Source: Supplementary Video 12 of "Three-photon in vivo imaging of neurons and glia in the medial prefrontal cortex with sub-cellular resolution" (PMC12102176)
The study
The authors build a three-photon microscope and test it for imaging cells in living animals, mainly in mouse medial prefrontal cortex, but also in mouse hippocampus, mouse spinal cord and the adult fly brain.

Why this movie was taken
It is the fly test. A live adult male Drosophila, 3–5 days old, is glued by the head to a coverslip with its cuticle intact and imaged from behind with 1300 nm excitation. Kenyon cells of the mushroom body (VT030559-Gal4) express GCaMP6f (green, brighter when calcium rises) and nls-mCherry (magenta, marks nuclei). Left: the recording, with nine numbered, circled regions; scale bar 10 µm. Right: dF/F traces with the same numbers; a red vertical line marks the position in the recording. White bands mark odour deliveries: OCT (3-octanol), MCH (4-methylcyclohexanol) and Ctrl (presumably mineral oil), three each. Methods give 3 s pulses separated by 35 s of clean air, but the printed 10 s bar suggests shorter gaps; no clock is shown.

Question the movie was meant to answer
Can calcium in individual Kenyon cells be followed through intact cuticle, and does it change with each odour or the control?

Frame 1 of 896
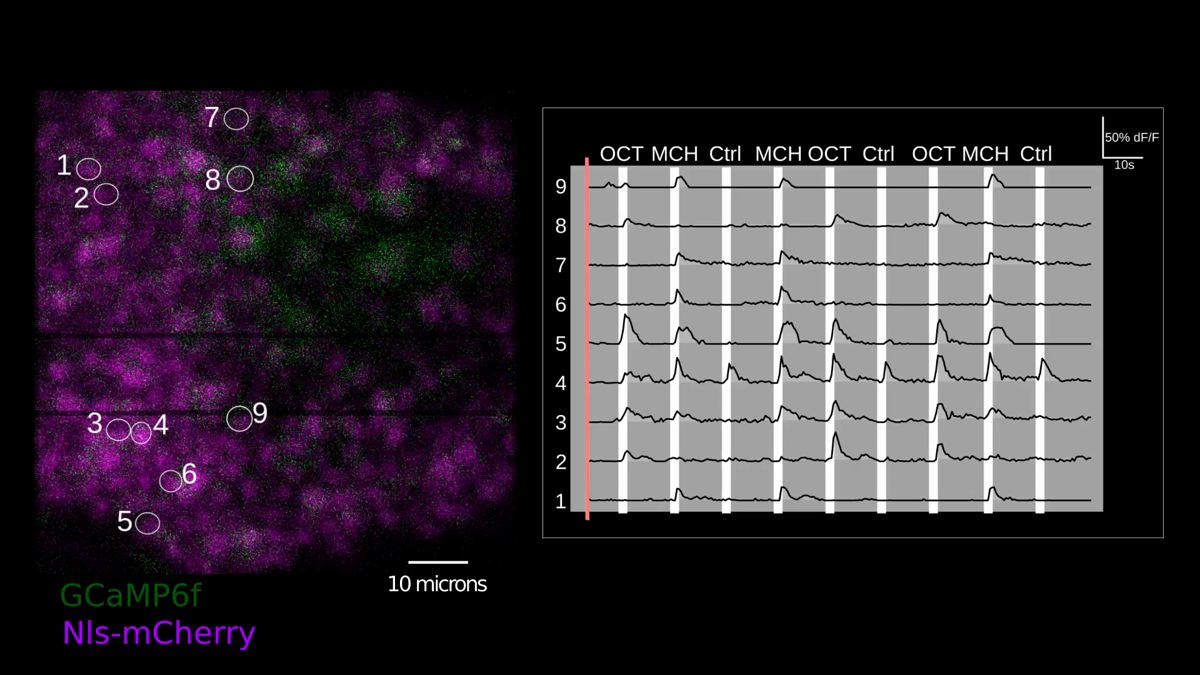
Kenyon cells, the intrinsic neurons of the mushroom body, are at rest here in clean air, before the first odour. Their small somata pack the posterior brain cortex, each marked by an nls-mCherry nucleus that nearly fills the cell, leaving only a thin shell of cytoplasm for GCaMP6f. The nucleus-poor zone with diffuse GCaMP6f is probably calyx neuropil or bundled neurites, where cytoplasm is plentiful, though a single plane cannot settle this.

In other work, olfactory projection neurons carry odour signals from the antennal lobe to the calyx, where each Kenyon cell samples only a few inputs through claw-like dendrites. It spikes mainly when several are active together, and the inhibitory APL neuron further restrains firing, so each odour recruits a sparse set of cells. Spiking and synaptic drive raise calcium, which GCaMP6f reports at the soma with a slower decay than the spikes themselves.

The experiment asks whether OCT, MCH and the control recruit different cells, and whether the same cells respond on repeats. For now, GCaMP6f is dim in the nine circled cells and the traces lie near baseline at the cursor, consistent with the low spontaneous firing known for Kenyon cells. The resolved nuclei show that single somata can be distinguished through intact cuticle.

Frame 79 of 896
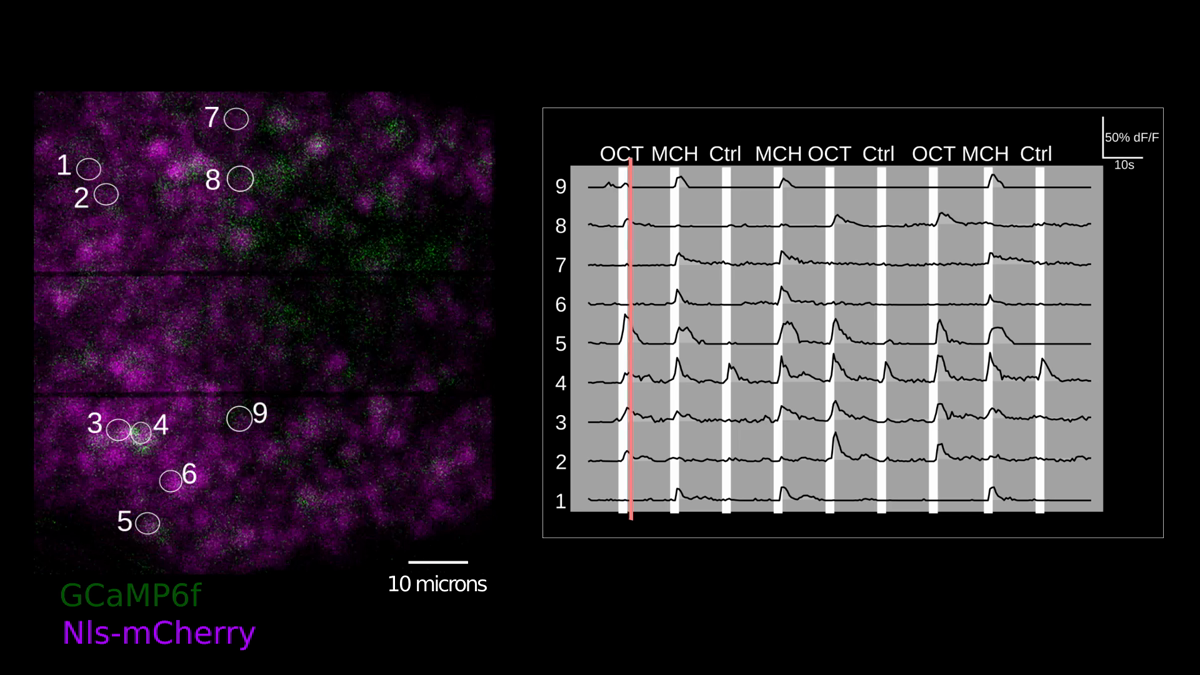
The first OCT pulse recruits a scattered minority of Kenyon cells. Their calcium stays low until the odour arrives, then GCaMP6f brightens during the pulse in a few separated somata, several of them uncircled (one beside 7, one between 1 and 8, one above 3 and 4), while most neighbours stay dim. This fits the sparse coding expected from coincident projection-neuron input and APL inhibition, neither of which is imaged here. The mCherry-marked nuclei smear and shift a little around onset, but the flares fill single somata whose own mCherry hardly changes, so refocusing alone would not make them.

The brightest circled soma is 4, with a smaller rise in 5, yet trace 5 is the largest (about 35% dF/F) and trace 4 is modest. Each trace follows the other's circle, so the numbers 4 and 5 are probably exchanged between picture and plot; I name these two cells by their circles. Traces 2, 3 and 8 rise by 9–16%, and 1, 6 and 7 stay near baseline.

A compact, nucleus-poor spot also flares in the neuropil-like zone, possibly a claw, neurite bundle or cell whose nucleus lies out of plane. Just after the pulse most cells have dimmed, probably as firing falls and calcium is cleared, though signal lingers at circle 4. Trace 9 makes two small bumps of similar size, one before the odour and one during it, so spontaneous firing or movement is likelier than a response.

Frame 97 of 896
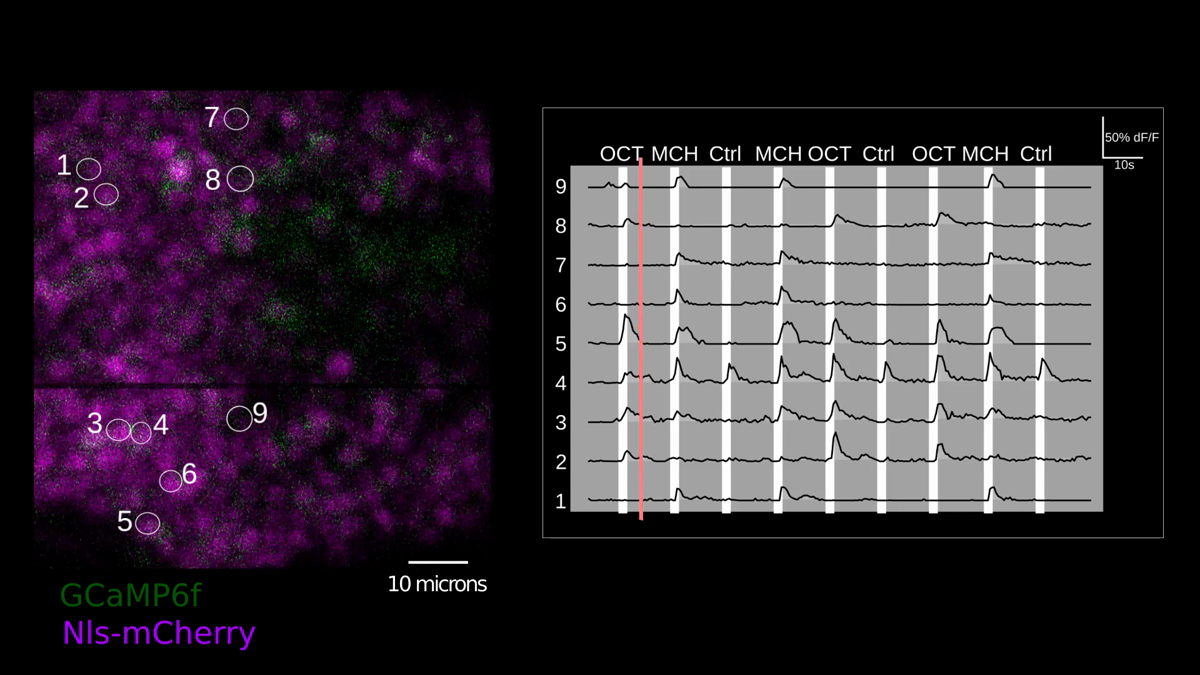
The Kenyon cells that answered OCT are returning to rest in clean air. GCaMP6f at circle 4 fades over successive frames to a weak residue, and trace 5, which follows that cell, falls from its peak nearly to baseline. Cells 2 and 8 are also back near rest, and so is the uncircled soma between 1 and 8 that flared during the pulse, while trace 3 and trace 4 (circle 5) remain slightly raised. By the printed bar this recovery takes about 2 to 4 seconds, longer than GCaMP6f's own decay usually needs. Calcium is therefore probably clearing slowly by pumping and buffering, or some firing outlasts the pulse as odour leaves the air stream; the movie cannot separate these. In other work, Kenyon cell somata often keep calcium raised after an odour ends (PMC5960692).

A second nucleus-bearing cell between 1 and 8 and a compact spot at the edge of the neuropil-like zone brighten late in the interval. In both, nuclear mCherry climbs in step with GCaMP6f, so tissue moving into the plane explains them better than after-responses. Most of the population is quiet before MCH.

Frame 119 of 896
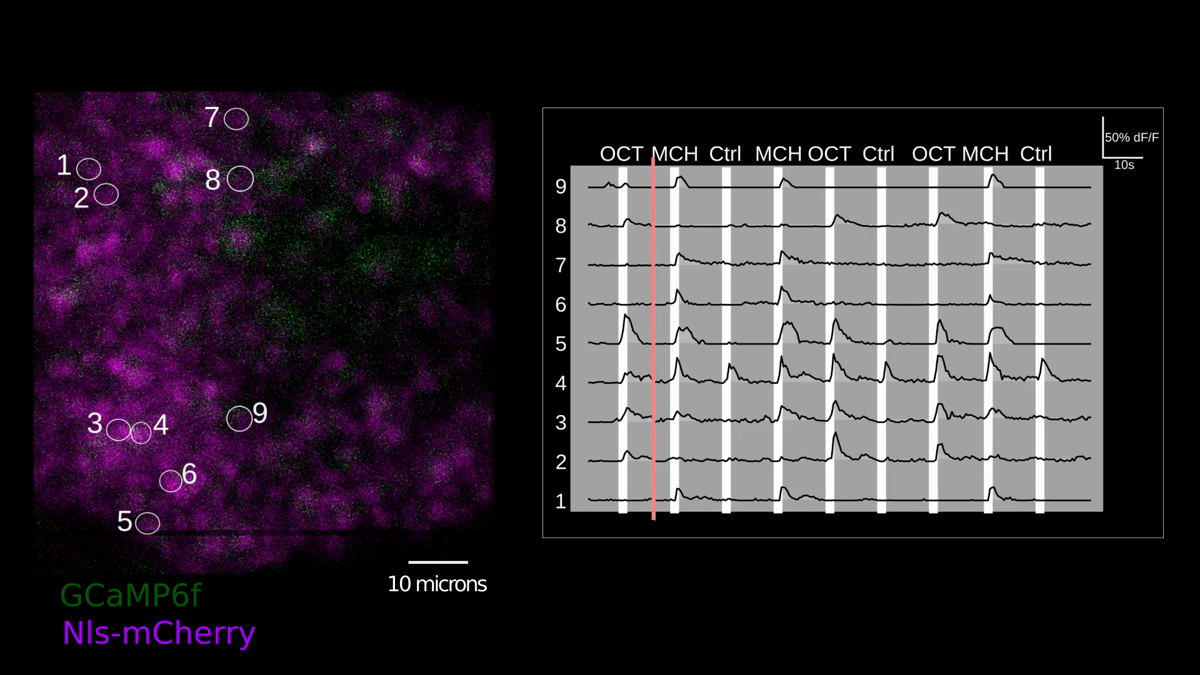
The Kenyon cells finish their recovery from OCT and are close to rest before the first MCH pulse. The faint GCaMP6f left beside circles 3 and 4 thins out and trace 3 settles. Trace 4, which follows the cell in circle 5, carries a low second hump that the circle itself also shows, before it too returns to baseline; brief late firing or slight movement could explain it. Trace 5, from circle 4, is flat, and cells 1, 6, 7 and 9 stay quiet. With little odour drive left, calcium clearance probably now outweighs entry. The diffuse GCaMP6f in the neuropil-like zone persists without a clear rise or fall between pulses, so it is probably mostly resting indicator fluorescence in densely packed processes.

The uncircled bright-nucleus cell between cells 1 and 8 stays bright for several frames, then fades together with its mCherry, while surrounding nuclei blur and change in relative brightness. The compact spot at the neuropil edge fades with its local mCherry as well. The brain has therefore probably drifted back in depth, and these changes say little about calcium.

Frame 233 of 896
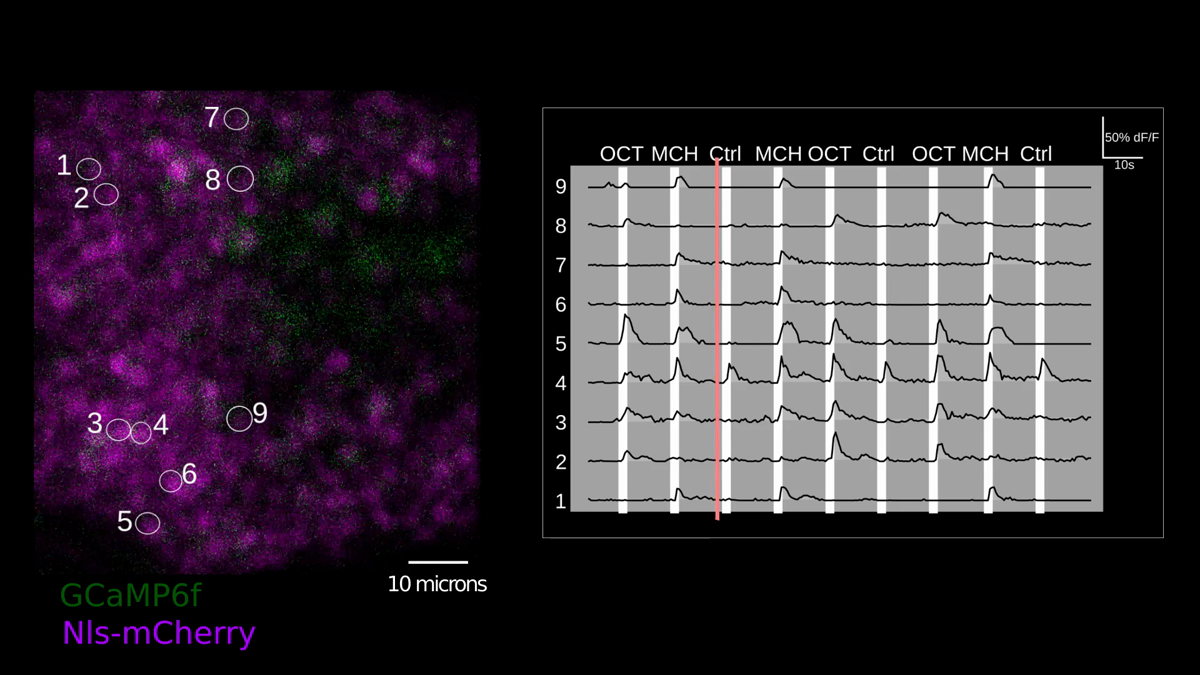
The first MCH pulse recruits a different but overlapping set of Kenyon cells. GCaMP6f brightens in circles 1, 4, 5, 6, 7 and 9, of which 1, 6 and 7 gave nothing during OCT and 9 only a small bump. Cells 2 and 8, which answered OCT, stay near baseline, as do the uncircled OCT-responsive somata between 1 and 8, beside 7 and above 3 and 4. The cells in circles 4 and 5 respond to both odours. Trace 3 also rises, by about 10% against 16% to OCT, though circle 3 touches the bright soma at 4 and may collect its light. Each cell probably samples its own mix of projection-neuron inputs, so the two odours cross threshold in different cells; shared input or broader tuning could explain 4 and 5. One pulse of each odour cannot yet establish selectivity.

Recovery again differs between cells. Circle 4 stays bright well past the pulse and circle 5 fades soon after it. The broad plateau is plotted as trace 5 and the sharp peak as trace 4, so the two numbers are indeed exchanged. Cell 6 dims early, and 7's trace has a long tail. By the current frame, just before the control, most cells are near rest. The bright-nucleus cell between 1 and 8 brightens and dims with its mCherry, so that change is movement in depth.

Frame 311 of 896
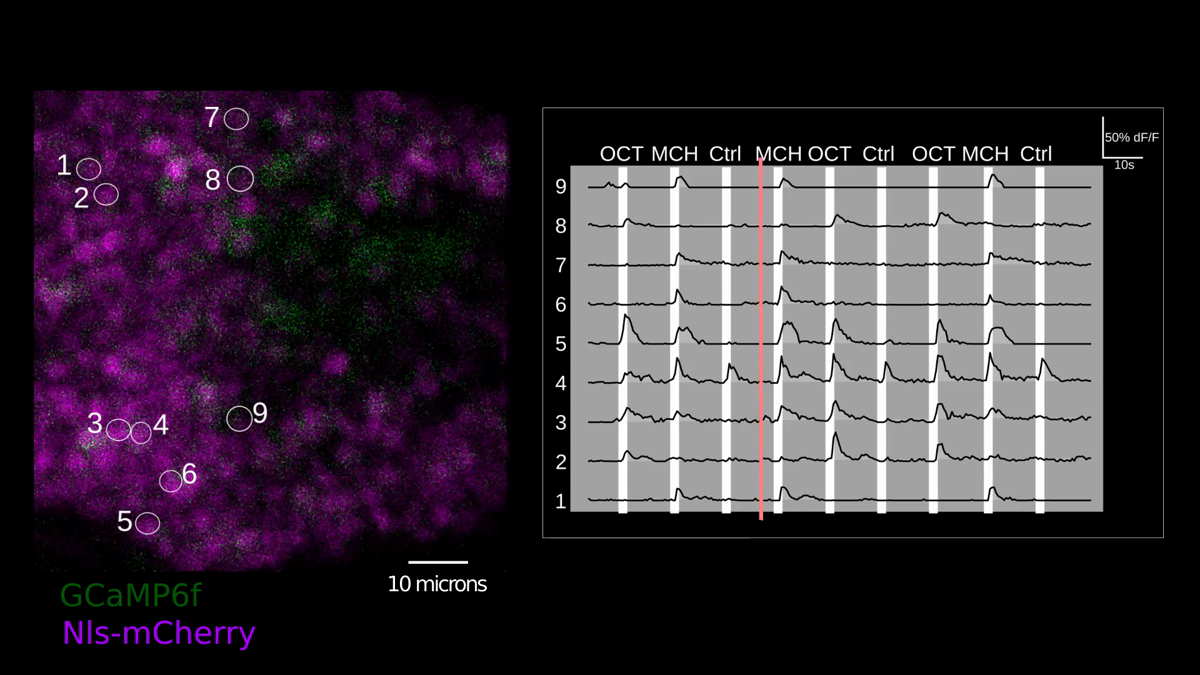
The control pulse leaves most of these Kenyon cells at rest, so the broader MCH recruitment was probably odour-driven rather than a response to the switch in air flow. The cell in circle 5 is the clear exception: its GCaMP6f flares during the pulse and fades over a few seconds. That rise of about 20% dF/F is plotted as trace 4, while circle 4 stays dim and trace 5 is nearly flat, as expected if the two numbers are exchanged. The flare sits about 2 µm off the circle's centre, less than a soma's width, so it is probably this cell slightly displaced. Having now answered OCT, MCH and control, it may receive input common to all three, such as solvent odour, residual odorant or an airflow cue.

It is not quite alone. The uncircled soma between 1 and 8 that answered OCT but not MCH brightens again with the control, without a rise in its mCherry. An airflow cue should have driven it during MCH too, unless MCH recruited extra inhibition, so a trace of OCT or a similar smell in the control line is a fair guess.

The nuclei then smear and sharpen again, so the brain moved, perhaps because the fly did. Small wiggles in traces 3 and 6 are therefore weak evidence of firing. The population is quiet before the second MCH pulse.

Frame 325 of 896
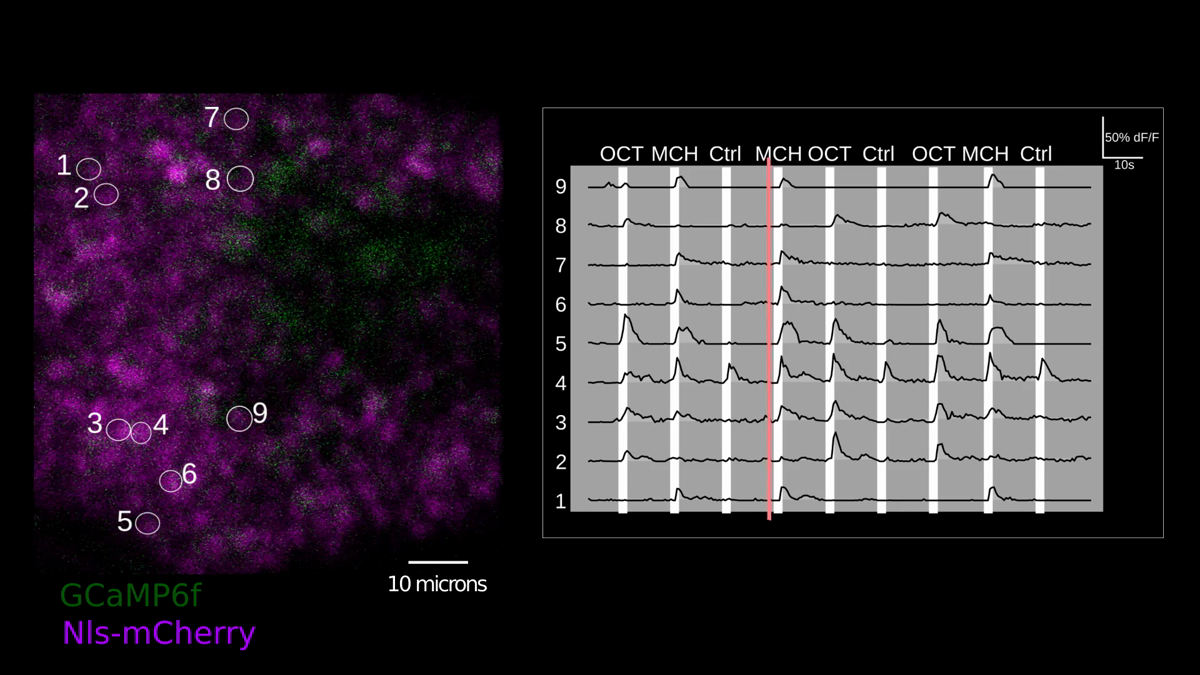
The Kenyon cells stay at rest in clean air up to the edge of the second MCH pulse. None of the nine cells shows a clear calcium transient, and the cell in circle 5 (trace 4) has returned near its baseline after the control, so the coming pulse will test the same cells from a similar starting state.

The main change is that the GCaMP6f glow below cells 3 and 4 weakens by about half and is nearly gone by the current frame. The mCherry of that neighbour falls in parallel and nuclei around it blur, so the tissue has probably moved partly out of plane rather than lost calcium. The same movement could explain the small jumps in trace 3. The neuropil-like zone keeps its diffuse GCaMP6f without a sustained rise, which again suggests resting indicator fluorescence rather than odour drive.

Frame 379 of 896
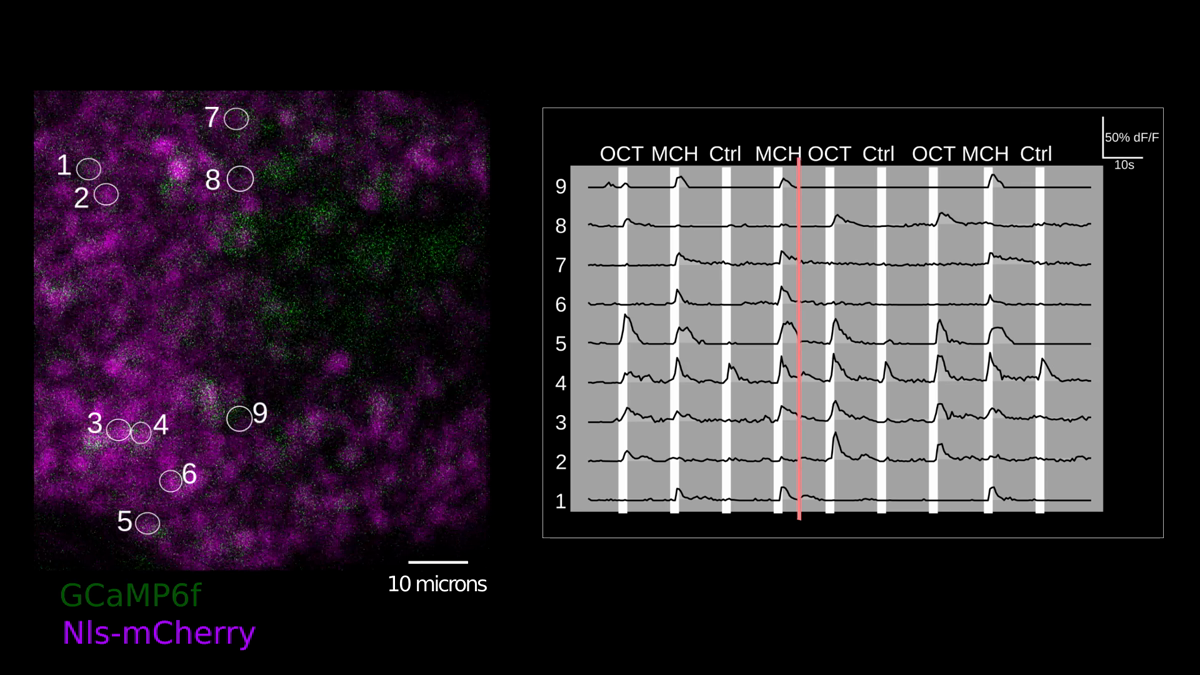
The second MCH pulse recruits the same cells as the first: GCaMP6f brightens in or beside 1, 4, 5, 6, 7 and 9, while cells 2 and 8 stay near baseline. Trace 3 rises by about 15%, as much as 1 and 7, though light from the soma at 4 may add to it. MCH now comes before OCT, so this pattern does not depend on a preceding OCT pulse. The repeat strengthens the case for stable tuning, probably set by each cell's fixed mix of projection-neuron inputs, though OCT must still be repeated.

The neuropil-like zone also brightens by about a third during the pulse and fades afterward, while mCherry there does not change. Driven Kenyon cell claws or neurites could therefore add to its resting fluorescence.

Calcium again falls at different rates. Cells 5 and 6 dim soon after the pulse, 9 shortly after them, while circle 4 keeps brightening past the pulse's end and then fades. Traces 4 and 5 repeat these two time courses with their numbers exchanged, which accounts for trace 5 staying high after circle 5 has dimmed. Most circled cells are near rest before OCT.

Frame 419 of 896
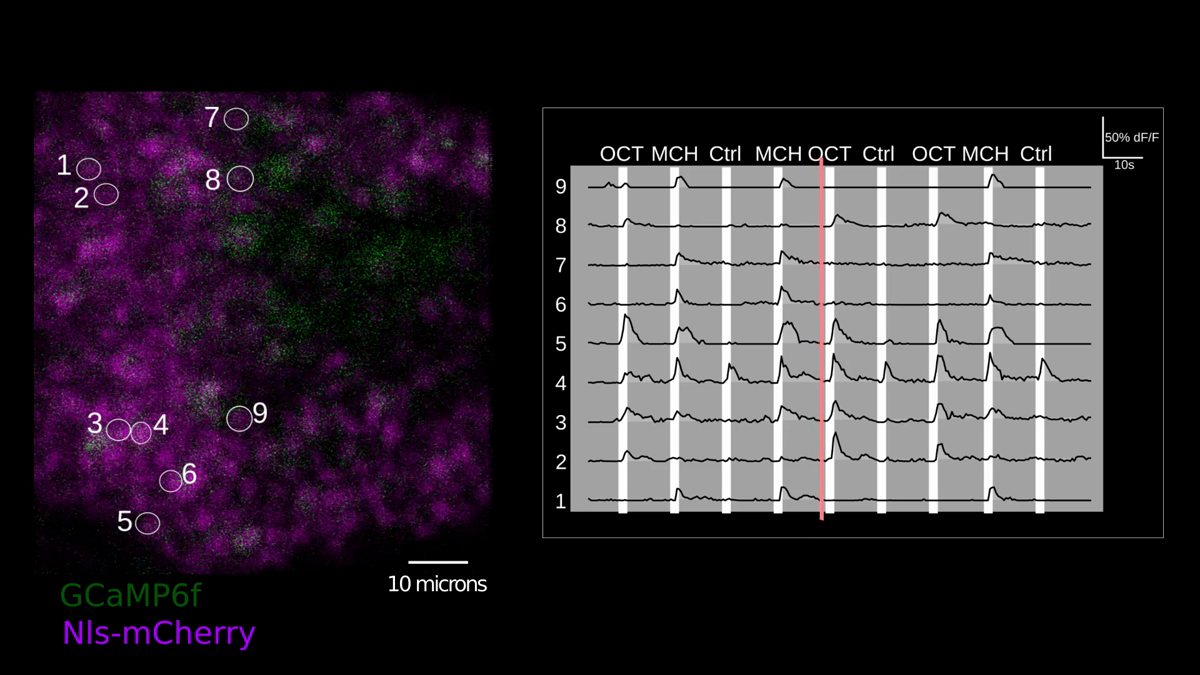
The Kenyon cells complete their recovery from MCH and sit near rest at the edge of the second OCT pulse. Trace 5, from circle 4, reaches baseline, 7's tail flattens out, and trace 4, from circle 5, settles after a small late hump, so these cells will meet OCT with little calcium left over from MCH. Cell 1 is a partial exception: its trace carries a low second hump, and GCaMP6f in its circle brightens again for a moment before fading. Its mCherry also rises a little, but later and less, so weak late firing is plausible and movement may contribute.

A few uncircled cells keep visible GCaMP6f, notably one below 8, where indicator surrounds the mCherry-marked nucleus as expected for a thin cytoplasmic shell. That steady signal is probably high indicator expression or raised resting calcium. The cell between 4 and 9 behaves differently: in clean air its GCaMP6f rises by about half and then partly fades, while its own mCherry stays level. With no odour present, this looks like a spontaneous calcium event, although many nuclei nearby do vary in brightness as the brain shifts in depth.

